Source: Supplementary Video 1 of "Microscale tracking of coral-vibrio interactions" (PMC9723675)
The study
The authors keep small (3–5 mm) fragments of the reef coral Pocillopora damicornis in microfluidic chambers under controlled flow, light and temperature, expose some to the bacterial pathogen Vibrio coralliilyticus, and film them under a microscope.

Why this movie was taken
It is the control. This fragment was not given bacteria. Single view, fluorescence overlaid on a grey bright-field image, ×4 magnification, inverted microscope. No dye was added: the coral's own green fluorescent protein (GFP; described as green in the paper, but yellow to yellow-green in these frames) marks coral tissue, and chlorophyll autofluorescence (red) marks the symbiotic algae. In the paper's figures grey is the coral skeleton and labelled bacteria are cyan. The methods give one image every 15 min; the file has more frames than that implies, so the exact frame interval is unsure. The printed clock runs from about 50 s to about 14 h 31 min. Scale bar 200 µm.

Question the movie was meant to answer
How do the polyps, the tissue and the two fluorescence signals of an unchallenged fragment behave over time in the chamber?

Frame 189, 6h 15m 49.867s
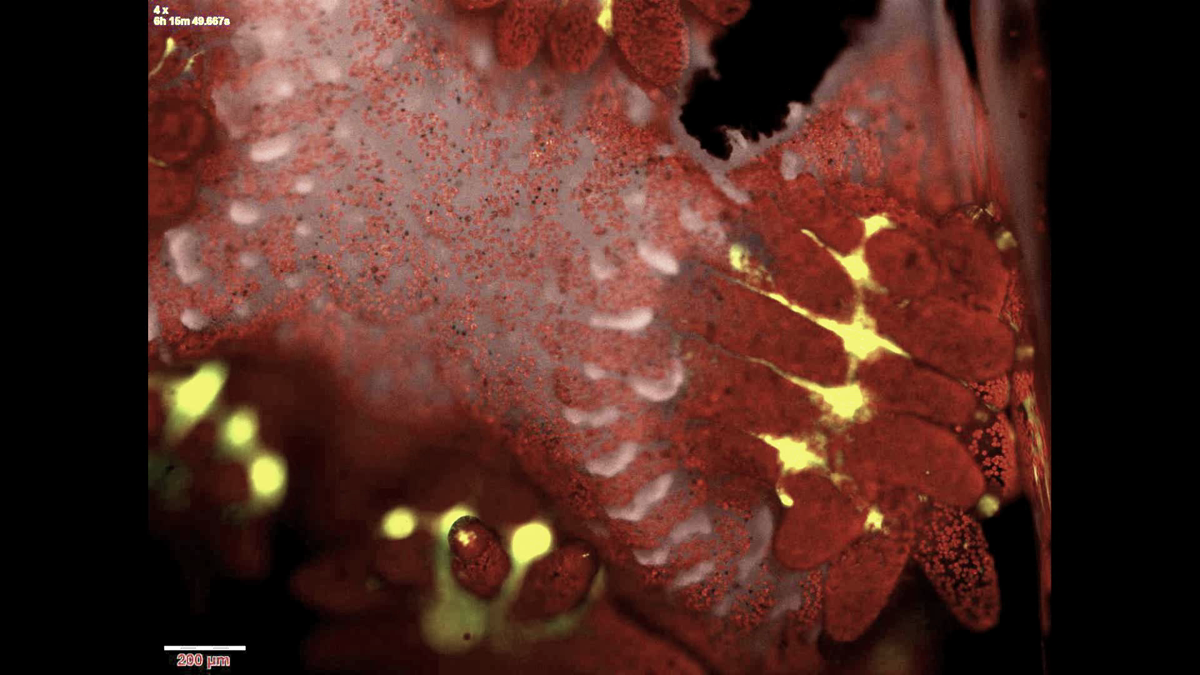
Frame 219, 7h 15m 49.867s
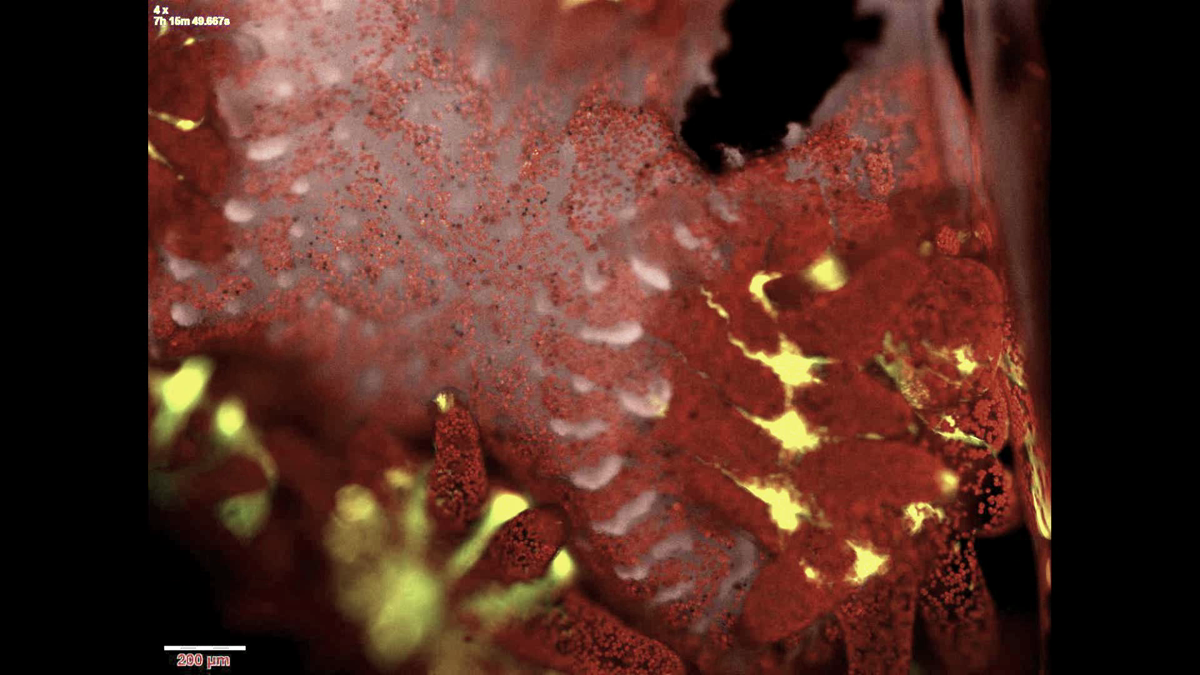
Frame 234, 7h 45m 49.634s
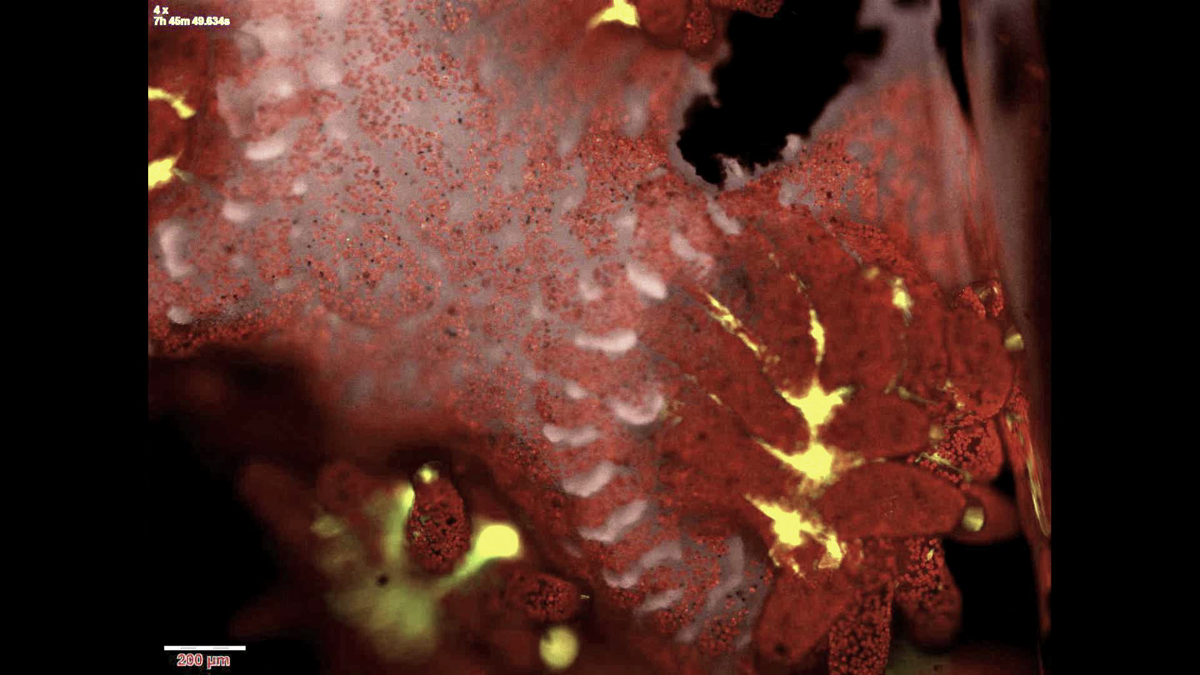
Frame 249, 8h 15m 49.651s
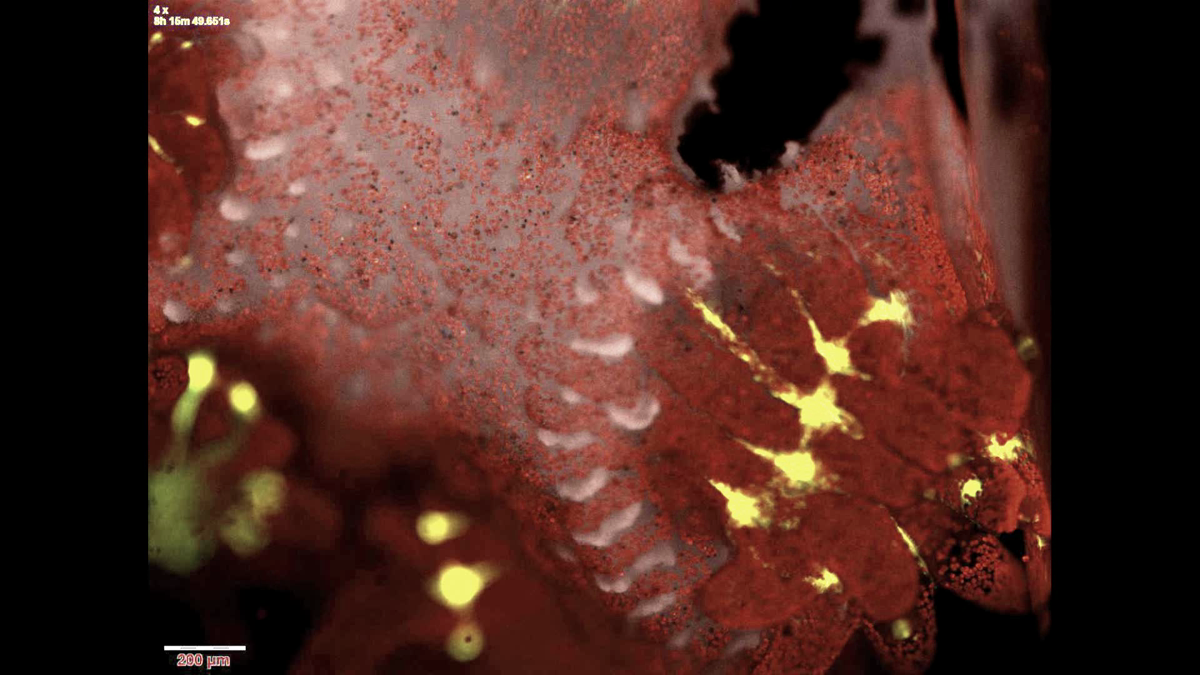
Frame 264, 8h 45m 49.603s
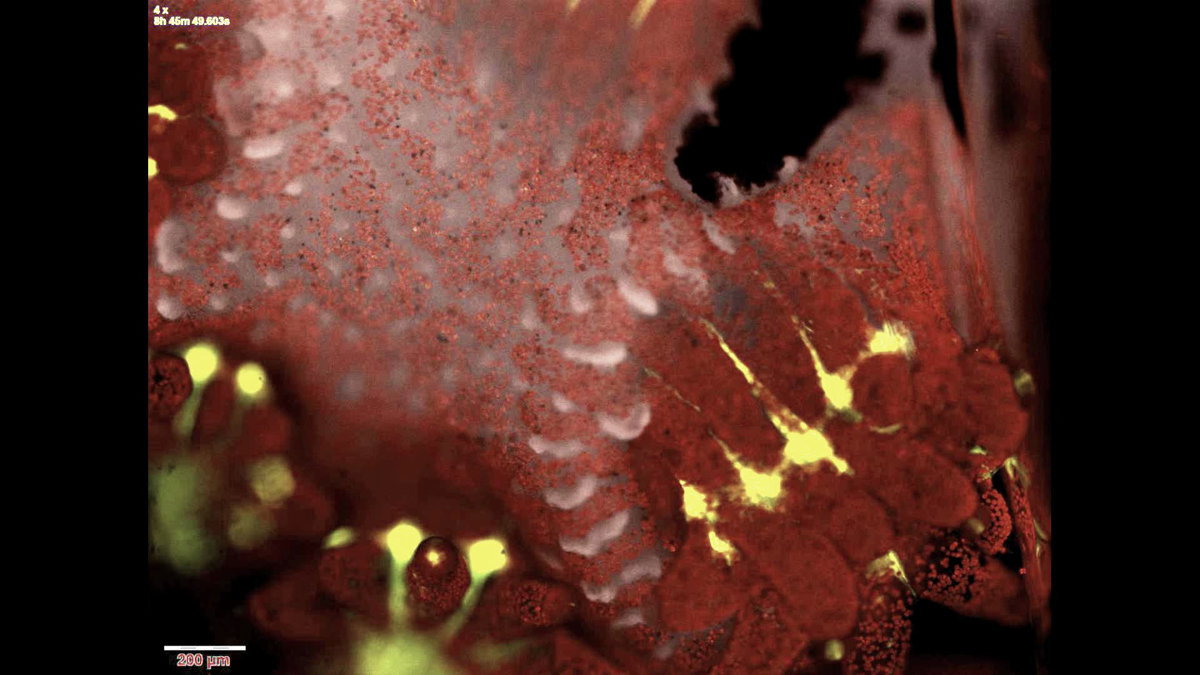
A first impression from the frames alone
Coenosarc often lifts over the skeleton when the adjacent polyp's column is long. Seen: a skeletal projection beside the gap is crisp through most of the first 5 h. It becomes a pale blur under algae-studded tissue in many images with a long edge-polyp column (7 h 45 min to 10 h 30 min, 12 h, 13 h, 14 h to 14 h 30 min). It is crisp again at 10 h 45 min, at closure at 11 h 45 min, and at 12 h 30 min. The exceptions at 11 h 15 min and 11 h 30 min have a long column and a clear projection. Inference: the polyp may pull the sheet up or share fluid with it. Pale, algae-poor windows formed this way could be mistaken for early lesions or bleaching. Focus change remains possible.

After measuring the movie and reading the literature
Stretching coral polyp may veil nearby skeletal spine
In one healthy coral fragment, a skeletal spine beside a polyp repeatedly changed from sharp to blurred and back within 15 minutes, mostly sharp when the polyp was short, but a small local tilt or focus change has not been ruled out.

A coral polyp can shorten into its cup or stretch far out. This asks whether the tissue round the cup moves too. Three needed tests fall short. Tissue height needs z-stacks, which do not exist. The link between spine sharpness and column length is not significant once slow time trends are respected (p=0.16 from 5.5 h, p=0.38 from 7.5 h). The second movie gives only weak support.

The switch itself is real. The file holds 59 distinct images at 15-min spacing, aligned because the fragment drifts and tilts. A spine below the gap is a crisp oval until 6 h, then often a grey patch edged by individual algae. Of the three gap-side spines two soften and one does not. Recovery and loss each take one interval (10.5-10.75 h and 11.75-12.25 h). Distant skeleton and algae do not lose sharpness, so global focus is not the cause.

Column length sets a loose condition. From 5.5 h the spine is crisp in 8 of 10 images with a short column, and in 2 of 27 with a long one (18 blurred, 7 intermediate). Setting aside four images with the polyp crossing or shifting makes it 7 of 7 and 2 of 26. The length cut-off was chosen afterwards. A second length measure shows no relation.

Local tilt is the serious rival. Four other spines on the same rim soften with column length more consistently than the chosen one, the spine's sharpness follows the nearest gap tooth (rho 0.64), and adjacent algae lose grain. A collar lifted all round the rim would do this, and so would a slight tilt of the edge. The tooth falls about 7% and the spine about 31%, which favours something local to the spine but does not decide.

The spines lie on the rim of the edge polyp's own cup, so the sheet is more likely column base and collar than coenosarc; this is inference. Fluid sharing and confusion with lesions or bleaching were not tested, and low-red area was larger in crisp images.

In Video 2 the algae at the polyp base sharpen with extension (rho 0.30, p=0.029), but tissue just beyond does not (0.02). Videos 3 and 4 cannot test it.

The paper's four figures, supplement text and control fluorescence plot do not report this. The nearest published case is coenosarc stretching under salt stress. What remains is a reversible change at two spines in one healthy fragment, cause undecided between lift and tilt.

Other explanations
1. Local tilt or focus change of the fragment edge, perhaps caused by the polyp pressing or pulling (0.35). For: four rim spines follow column length, P3 tracks the gap tooth (rho 0.64), adjacent algae soften, fragment scale differs between blurred and crisp sets. Against: distant focus is unchanged; the tooth falls about 7% while P3 falls about 31%; rotation does not differ (p=0.38); controlling for scale and rotation leaves the relation as it was from 5.5 h (-0.35) but not from 7.5 h (-0.08).
2. Stretching and thinning with the sheet still on the spine (0.1). For: gaps between algae. Against: thin tissue on a spine should leave its edge crisp (inference).
3. Collar inflation unrelated to the polyp, sharing a slow trend (0.1). For: circular-shift p=0.16 and 0.38. Against: paired switches at 10.75 and 11.75-12.25 h, though only 10 of 14 large changes agree.
4. Polyp lying over the site: true at 6.75 and 7.25 h, not at 9-10.5 h.
5. Repeated frames: rejected, collapsed to 59 images; compression limits algal texture.

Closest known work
Nearest: PMC4785229 (opened, passages): P. damicornis coenosarc stretches and thins under rising salinity, then severs. Same species and connecting tissue; there stress-induced and ending in rupture, here unchallenged and reversible. What is left as new is only reversible loss of sharpness of two rim spines in one fragment, cause undecided.
PMC4020768 (opened, passages): fluid-filled blisters rise from Echinopora coenosarc; chronic, 2-8 mm, not linked to extension.
PMC10904758 (opened, passages): polyps and coenosarc share a coelenteron; permits coupling, no movement measured.
PMC3427877 (opened, passages): tissue movement mentioned as a light modulator; no rim dynamics.
PMC4945872 (opened, passages): bleached coenosarc may thin or retract; bleaching setting.
PMC6462045 (not opened, listing only).
Search covers titles and abstracts, passages only were read.

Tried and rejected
Left-polyp spines as controls: tracker stuck to the image border. Template match of P3: biased by tilt, replaced by edge gradient. Hub-to-P1 length: no late relation and opposite sign for normalised changes, kept as evidence against. Low-red area round P3: steps up with time, does not follow late length (rho -0.23, p=0.24), larger in crisp images. Naive p-values (P3-length -0.33, p=0.046; changes -0.34, p=0.043) do not survive circular shift for levels; the change test was not repeated that way. Video 2 first region overlapped the column; there the distant region lost absolute sharpness with extension (-0.31), gone after brightness normalisation. In a check left-base sharpness was null (-0.02) though its dark area rose (0.36). Regions narrowed to exclude the column in a check. Time-stamp crop was off the image.

